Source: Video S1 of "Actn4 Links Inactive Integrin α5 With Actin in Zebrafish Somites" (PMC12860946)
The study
The authors use mass spectrometry to compare proteins associated with integrin α5 (Itgα5, a fibronectin receptor) in different activation states in zebrafish embryos, then image selected partners in living embryos during somite formation. Somites are blocks of mesoderm that form one after another along the body axis, separated by boundaries.

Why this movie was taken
To follow Itgα5 together with α-actinin 4 (Actn4), an actin cross-linker, over time during somite boundary formation. mRNAs injected at the one-cell stage encode Itgα5-GFP (green) and Actn4-RFP (magenta); overlap of the two colours looks white. The embryo, at about the 12 to 14 somite stage, is mounted in agarose with its dorsal side facing the cover glass and imaged by confocal microscopy at about 22 °C. Single merged panel; one image every 3 min; no clock is printed and the total duration is not stated. Scale bar 20 µm.

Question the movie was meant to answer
How are Itgα5 and Actn4 distributed relative to each other along somite boundaries, and does this change over time?

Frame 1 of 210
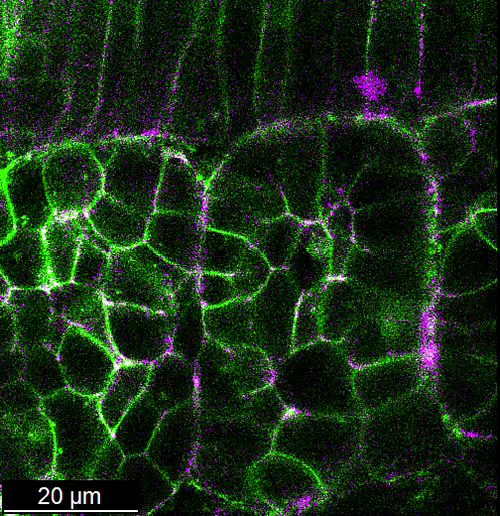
The paraxial mesoderm of this zebrafish embryo is being divided into somites. In other work, cells facing a new boundary become epithelial, and their Itgα5 clusters and assembles fibronectin into a matrix that holds neighbouring somites apart. Actn4 cross-links actin filaments, and α-actinins can also bind integrin β tails, so Actn4 could help couple the Itgα5 receptor to the cortex and bear tension there. The movie tests whether the two proteins occupy the same boundary sites and whether that changes as boundaries mature.

Two boundaries are already present, flanking one complete somite about 35 µm long. Itgα5 outlines most cells, including contacts inside the somites, so it is not yet confined to boundaries. Actn4 is more selective: it is enriched along both boundaries and at some internal junctions where several cells meet, where it overlaps Itgα5. A diffuse Actn4 patch about 5 µm across stands roughly 2 µm beyond the complete somite's edge, among the elongated axial cells (probably neural tube or notochord), so it probably belongs to one of them. One boundary is broader and richer in Actn4, while the other is thin and patchy, with smaller, polygonal cells beyond it. The thin one is probably younger, though one frame cannot establish that. Uneven inheritance of injected mRNA could explain brightness differences between cells, so changes over time will be more informative.

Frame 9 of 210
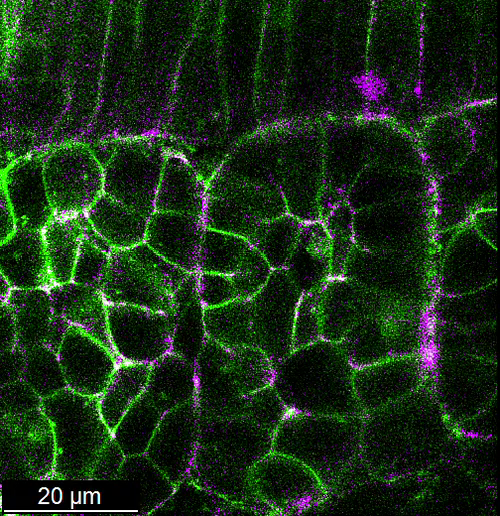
The somites and both boundaries show no change here, but this should not be read as stability of the Itgα5 or Actn4 pattern. Every cell outline, Actn4 patch and junction of overlap is the same as before, apparently down to the speckle of single-pixel noise, which would differ between separate scans even in a motionless tissue. In living mesoderm, cells would also be expected to shift a little over 24 minutes, the time eight 3-min intervals would span. Most likely the video holds one acquired image across several frames, so we are still looking at the first time point and the frame number overstates the elapsed time.

The starting distribution therefore stands: Itgα5 around most cells, and Actn4 concentrated at boundaries and selected internal junctions. Whether either protein is turning over or being recruited there cannot yet be judged.

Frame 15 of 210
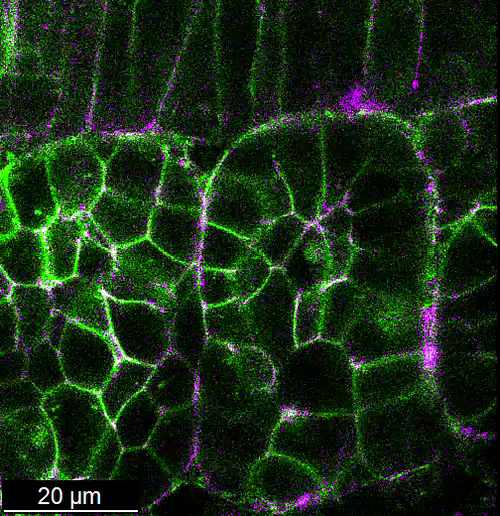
The somite cells are remodelling their contacts while the boundaries keep their positions. The noise pattern has now changed, so this is a new scan; held images still make the elapsed time uncertain, perhaps as little as one 3-min interval.

Inside the complete somite, a short contact carrying both Itgα5 and Actn4 has given way to a compact meeting point from which several junctions radiate. This could be actomyosin shortening a contact, or apical ends gathering at the somite core as cells become epithelial; a slight focus shift could also contribute. Along the thinner boundary, Itgα5 forms a sharper, more continuous line where the somite curves toward the axial tissue, consistent with receptor clustering, though the focal plane again matters. Across that boundary, the corner cell has lost its bright cap of overlap and changed shape.

Actn4 persists in the large patch on the broader boundary, so its enrichment there outlasts this cell-shape change, but neither protein has visibly cleared from internal contacts.

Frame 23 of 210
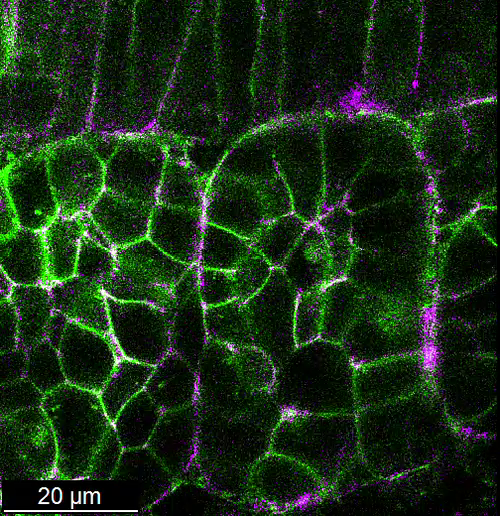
The somite cells show no further change, because this is still the second scan: every contact, Itgα5 outline and Actn4 patch is repeated down to the noise. The frames therefore give no evidence on whether either protein is stable or turning over at the boundaries.

The repeat does help with the speed of the earlier change. The first scan was held for 14 frames, and if the others are held about as long, the contact rearrangement inside the somite took a single 3-min interval. In other epithelia, actomyosin usually needs several minutes or more to shrink a whole junction, and 22 °C would slow zebrafish cells further. We probably saw the last step of a contact already collapsing, or a small focus shift, so one pair of scans is weak evidence for epithelialization. The next scan should show whether the radiating junctions at the somite core persist.

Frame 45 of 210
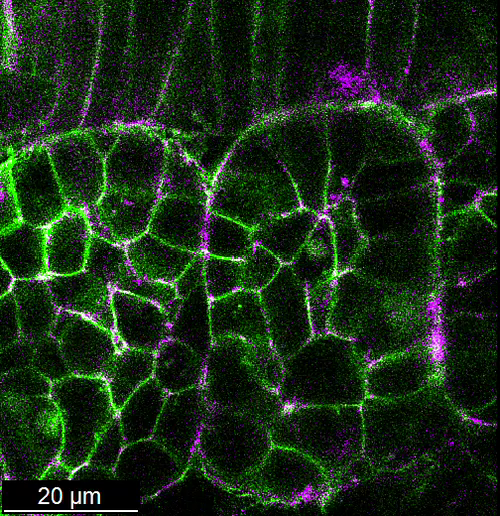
The two somites are rounding off where they meet near the axial tissue. Across the thin boundary, the neighbouring somite's patchy corner becomes, over two new scans (about 6 min), a nearly continuous line of Itgα5 and Actn4 running into the boundary. Corner cells may be aligning their basal surfaces there, with integrin and cortical actin assembling together.

The radiating junctions at the somite core persist, so the earlier rearrangement was probably real and not a momentary focus change. Nearby, an elongated cell gains clearer Itgα5-lined sides, which fits epithelial organisation, though slow focal drift could also sharpen hazy outlines.

Actn4 remains dense in the large patch on the broad boundary, where Itgα5 is not comparably enriched, so their overlap is still incomplete. The diffuse Actn4 patch in the axial tissue, which touched the complete somite's edge at frame 15, stands off it again by a few micrometres and leaves a smaller spot at the edge. Its shifts relative to the somite fit actin in a neighbouring axial cell rather than in a somite cell.

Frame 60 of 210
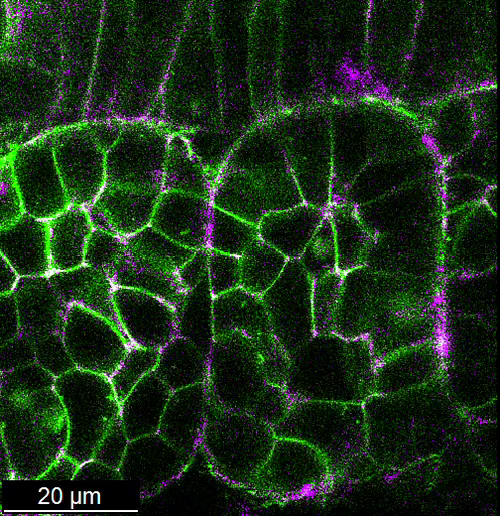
The somites keep their shape and spacing while cells inside them go on adjusting contacts, over one new scan (about 3 min). Across the thin boundary, a four-sided cell loses its domed top as its contacts straighten, which suggests tension rebalancing between neighbours. Deeper in that somite, a small wedge-shaped cell begins to narrow: its outline, about 45 µm² in the scan before, covers about 37 µm² now. That loss is only slightly outside its earlier variation, so it could be constriction or a slightly different level through a tapering cell.

The corner cell again shows a bright arch of Itgα5/Actn4 overlap, so the continuous line I took for basal alignment was at least partly transient or focus-dependent.

Actn4 remains enriched in a stretch of the thin boundary and in the large patch on the broad one, exceeding Itgα5 in both. The radiating core junctions also persist, with Actn4 gathered around them. Boundary enrichment is thus outlasting local cell movements, but Itgα5 still outlines internal contacts, with no clear redistribution toward boundaries.

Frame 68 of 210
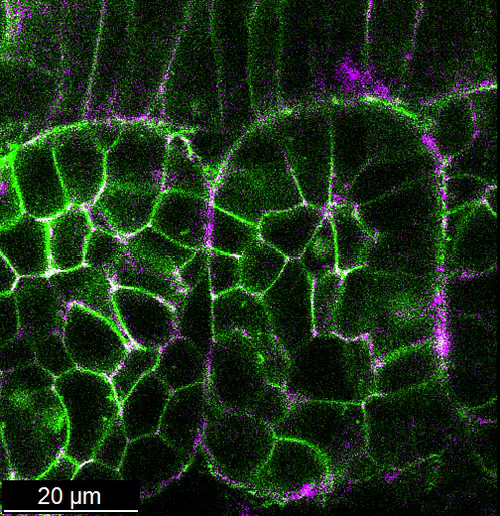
The somites show no new behaviour, because this is still the scan described at frame 60: the core junctions, Itgα5-lined contacts and Actn4 boundary patches repeat down to the noise. Their sameness says nothing about how fast either protein turns over.

The repeat fits a hold of 15 frames per scan, making this the fifth time point, about 12 min after the first, with the whole movie covering about 42 min. In other work, the zebrafish segmentation clock slows as it cools, and a fit to its measured rates gives about 42 min per somite at 22 °C, against about 25 min at 27 °C (PMC8821593), so the recording should span about one somite cycle. The cell-contact changes so far are therefore minutes-scale adjustments, and the lack of clear Itgα5 redistribution toward the boundaries after about 12 min is not evidence that boundary maturation has stalled.

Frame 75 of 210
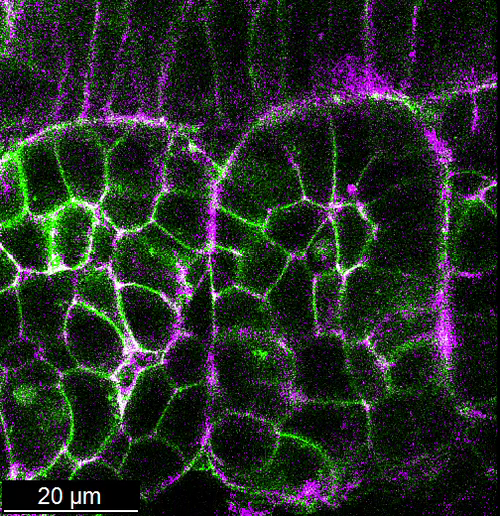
A small cell in the neighbouring somite is being squeezed or is leaving this plane. In this new scan (probably the sixth, about 3 min after the last), its polygonal outline has collapsed into narrow compartments whose crowded walls are rich in both Itgα5 and Actn4. Actomyosin constriction could do this, as could a cell sliding deeper between its neighbours; folded membrane alone would also raise both signals.

The four-sided cell in that somite has regained its domed top, so the straightening I noted at frame 60 was a reversible fluctuation, not lasting tension rebalancing. The radiating junctions at the complete somite's core persist, with a compact Actn4 spot now beside them.

Actn4 looks stronger along the thin boundary, exceeding Itgα5 over longer stretches. However, Actn4 signal also rises in axial tissue and dim cell interiors, so reporter maturation or a brightness change could contribute, and boundary-specific recruitment is unproven. Itgα5 still outlines internal contacts.

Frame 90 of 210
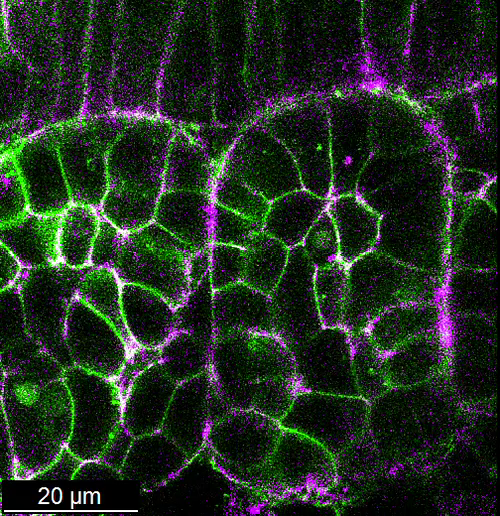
The somite cells' internal contacts appear more distinct, while Actn4's apparent gain along the thin boundary has not lasted. In probably one new scan (about 3 min), Itgα5 traces several outlines in the complete somite more fully, including a contact running from the core junctions toward the broad boundary. That fits cells spanning core to boundary as they become epithelial, but so many outlines sharpening together suggests a small focal shift contributes.

Actn4 weakens along the lower thin boundary and in the patch beside the axial tissue, so the rise at frame 75 was probably fluctuation or focus, not steady recruitment. Dense Actn4 patches persist on both boundaries, still exceeding Itgα5.

In the neighbouring somite, the squeezed cell's small compartments have mostly disappeared, consistent with it leaving this plane or constricting further. Another cell there shows a more compact internal Itgα5 cluster, perhaps receptor in Golgi or endosomes.

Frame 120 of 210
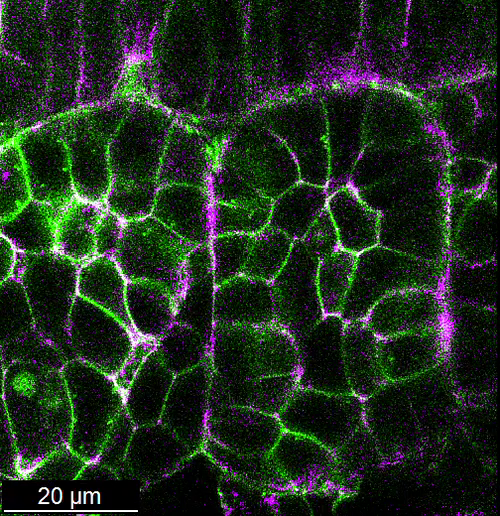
A wedge of Itgα5 and Actn4 appears in the axial tissue just beyond the neighbouring somite. Over two new scans (about 6 min), a short bulge forms on the previously smooth interface, then becomes a broad-based process about 7 µm long, with Actn4 concentrated at its tip and Itgα5 along its body and base. The somite's own edge peaks beneath it but stays closed, so the wedge probably lies on the axial side: the tapering foot of an axial cell, a junction between axial cells, or a migratory cell such as neural crest. In other work, fibronectin glues the neural tube to the paraxial mesoderm (PMC7108867), so an adhesion there could pull the somite edge into a peak, though no force is measured here.

Deeper in that somite, the four-sided cell rounds and its crisp Itgα5 wall becomes diffuse, probably as the membrane tilts. The squeezed cell shows again as a slit of about 14 µm² between walls rich in both proteins, so it had not left this plane and is still narrowing.

Actn4 again exceeds Itgα5 over a longer upper stretch of the thin boundary, so its level there fluctuates. The broad-boundary patch persists, and Itgα5 still outlines internal contacts.

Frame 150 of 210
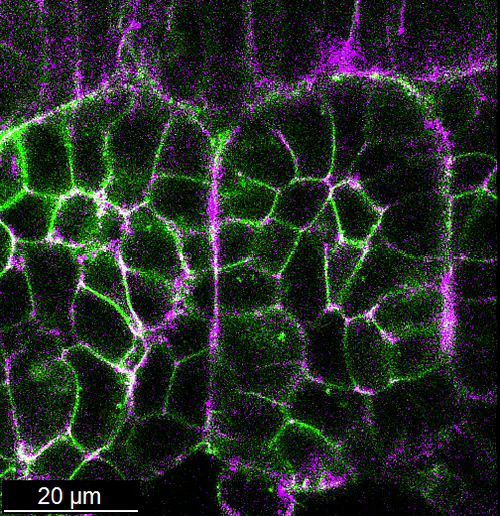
The thin boundary gains Actn4 relative to the rest of the somite. Over two scans (about 6 min), its average Actn4 rises from about 1.3 to 1.6 times that of internal contacts and now runs almost continuously, while Itgα5 there stays level relative to those contacts. Actn4 brightens across the whole field too, but this comparison within one somite largely discounts that. Added cortical cross-linking at a maturing boundary would fit, although a slightly different focal level could also contribute.

The Itgα5 haze in the wedge beyond the neighbouring somite thins, while its Actn4-rich tip lies farther out, about 9 µm from the peaked edge and in line with axial cell borders. The structure is therefore lengthening into the axial tissue or being cut at a new level. At the complete somite's axial edge, the diffuse Actn4 patch sits at the foot of one axial cell border with little Itgα5, so it is probably that axial cell's actin.

In the neighbouring somite, the narrowing cell halves again, to about 7 µm², consistent with constriction or sinking. The four-sided cell regains its crisp wall, supporting membrane tilt. Another cell's round internal Itgα5 cluster becomes diffuse, by dispersal or movement out of focus.

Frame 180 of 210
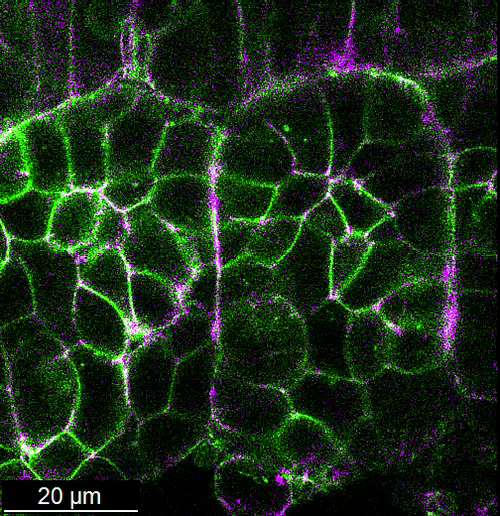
A small cell in the neighbouring somite closes its visible outline: over two scans (about 6 min), its gap narrows to a slit of about 4 µm² and then becomes a compact knot rich in Itgα5 and Actn4. This completes the shrinkage from roughly 45 µm² in the first scans and fits actomyosin constriction, although sinking below the plane would look similar.

In the complete somite, a cell against the thin boundary takes on a rounder, fainter outline about 13 µm across and loses its internal Itgα5 cluster. It might be rounding for mitosis, but a different optical level is equally possible.

Paired membranes carrying both proteins now extend from the neighbouring somite's peaked edge between axial cells, so the wedge there probably belongs to axial cell borders.

Itgα5 now also rises along the thin boundary, from about 0.54 to 0.65 times its level at internal contacts, so overlap there becomes more even. Actn4 looks weaker there, but it has dimmed over the whole field; relative to internal contacts it holds at about 1.6, so there is no sign of loss. Itgα5 still outlines internal contacts.

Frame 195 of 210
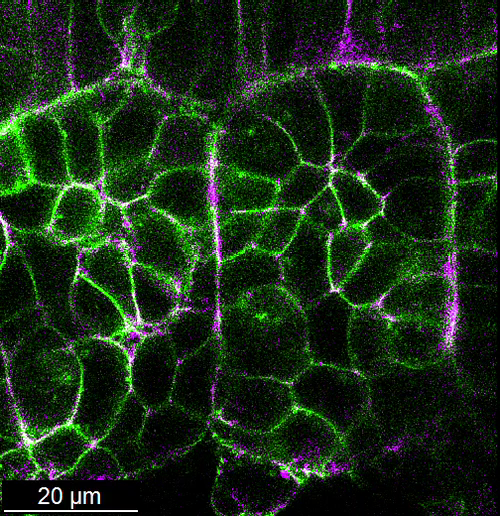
The knot where the small cell closed in the neighbouring somite opens slightly. In one new scan (about 3 min), it resolves into a small triangle, under 2 µm² inside, of Itgα5-rich walls around a spot dominated by Actn4. This could be a constricted cell end filled with cross-linked actin, relaxing a little, or a slightly different level through a tapering cell; either way, the closure at frame 180 was not final.

In the complete somite, the large rounded cell shows an internal Itgα5 cluster again. Because Golgi normally disperses in mitosis, this weakens my rounding-for-division idea and favours a focus change. At the core, one junction meeting point appears to open into a short Itgα5/Actn4-rich contact, while the main radiating junctions hold.

Curved cell outlines now flank the paired membranes above the neighbouring somite's peak, as expected if these are axial cell borders. Both proteins keep the higher level they had reached along the thin boundary, and Itgα5 still outlines internal contacts.

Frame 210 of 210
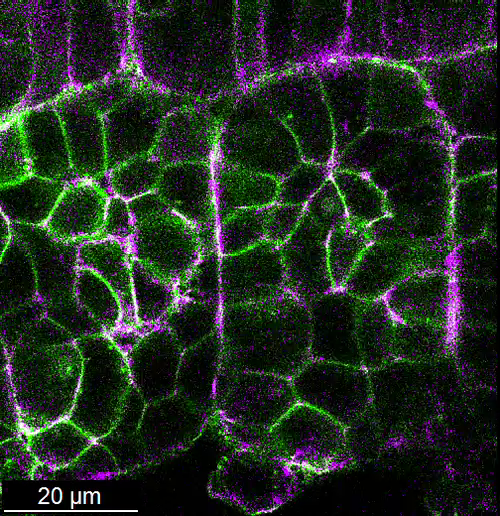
The neighbouring somite's cells are still trading shape with one another in the last interval, one scan (about 3 min). A nearly straight, Itgα5-rich wall bows into an arc, and the cell beside it, which had tapered to a point at the former knot, now ends bluntly against a wider band of Itgα5 and Actn4. Relaxing tension or a pressure shift between cells could do this, as could a section at a slightly different level.

In the complete somite, a short contact at the core draws together into one Actn4-rich meeting point, so the radiating arrangement tightens again. The large cell's domed top flattens and its Itgα5 cluster disappears again, without division, further weakening the mitosis idea.

Actn4 brightens over the whole field in this scan, so its stronger look along the thin boundary is not new recruitment. Over the whole movie, however, both proteins gained there relative to internal contacts: Actn4 from about 1.2 to 1.6 times, and Itgα5 from about 0.55 to 0.7 times. This fits a strengthening boundary, with focal change still possible. Actn4 also stays enriched at the broad boundary and overlaps Itgα5 only partly, while Itgα5 never clears from internal contacts.

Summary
The paraxial mesoderm keeps two somite boundaries throughout, while cells between them adjust shape and contacts. In other work, cadherin 2 holds Itgα5 inactive between adjoining cells, and active Itgα5 assembles fibronectin on the somite surface and boundaries (PMC7108867), while Actn4 cross-links tension-bearing cortical actin. The file holds 15 scans, each for about 15 frames, spanning 42 min: about one somite cycle at 22 °C (PMC8821593).

By 3 min (frame 15), cells at the complete somite's core met in radiating junctions, which largely persisted. A small neighbouring-somite cell held near 40 to 47 µm² for 9 min, then narrowed to about 20 µm² at 15 min, 7 µm² at 30 min and a closed knot at 36 min, which then partly reopened. From about 21 min, the neighbour's axial edge peaked beneath a wedge of both proteins that resolved into paired membranes, probably axial cell borders. The thin boundary straightened in the first half, and from about 30 min it carried more Actn4. The whole field shifted together by about 8 µm toward the axial side, so that is embryo movement, not somite reshaping.

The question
Both proteins lie along the boundaries, but their overlap is incomplete. Actn4 is concentrated there and exceeds Itgα5 roughly twofold in signal in a dense stretch of the broad boundary throughout (frames 1, 75, 150, 210). Itgα5 marks boundaries and most internal contacts, and never clears from the latter. The two also overlap at multicellular junctions inside somites, so overlap is not boundary-specific.

Their distribution does change on the thin boundary. Actn4 there stayed at 1.1 to 1.3 times its level at internal contacts for most of the first 24 min, apart from a brief rise at 15 min, then reached about 1.6 from 30 min. Itgα5 followed, from about 0.55 to 0.65 at 36 min and 0.7 at the end. Actn4 brightness jumps over the whole field from scan to scan (frames 75, 180, 210), so such jumps alone are not recruitment; the ratios largely discount them. Axial Actn4 rises too, and focus may drift, so recruitment is likely but unproven. Overlap at this resolution does not show binding, and neither signal reports integrin activation.

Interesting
1. The broad boundary's dense Actn4 stretch lasts the whole movie without matching Itgα5 and shows no consistent lengthening. It could be a tension-bearing cortex, or simply high expression in one cell. I am sure it persists but unsure why. Mosaic labelling, actin and myosin reporters, and laser cutting would separate these.

2. On the thin boundary, the Actn4 gain precedes the Itgα5 gain by about 6 min. Actn4 may reinforce the cortex before more receptor gathers, but this is one boundary in one embryo and one plane, so confidence in the order is low. Z-stacks of several new boundaries with a membrane reference would test it.

3. The small neighbouring-somite cell narrows over about 25 min while both proteins become about twice as bright at its site, relative to the field (frames 60, 75, 180). Constriction, sinking or extrusion could explain this. I am fairly sure of the narrowing, less of the cause. Z-stacks with a membrane and myosin reporter, with and without myosin inhibition, would decide.

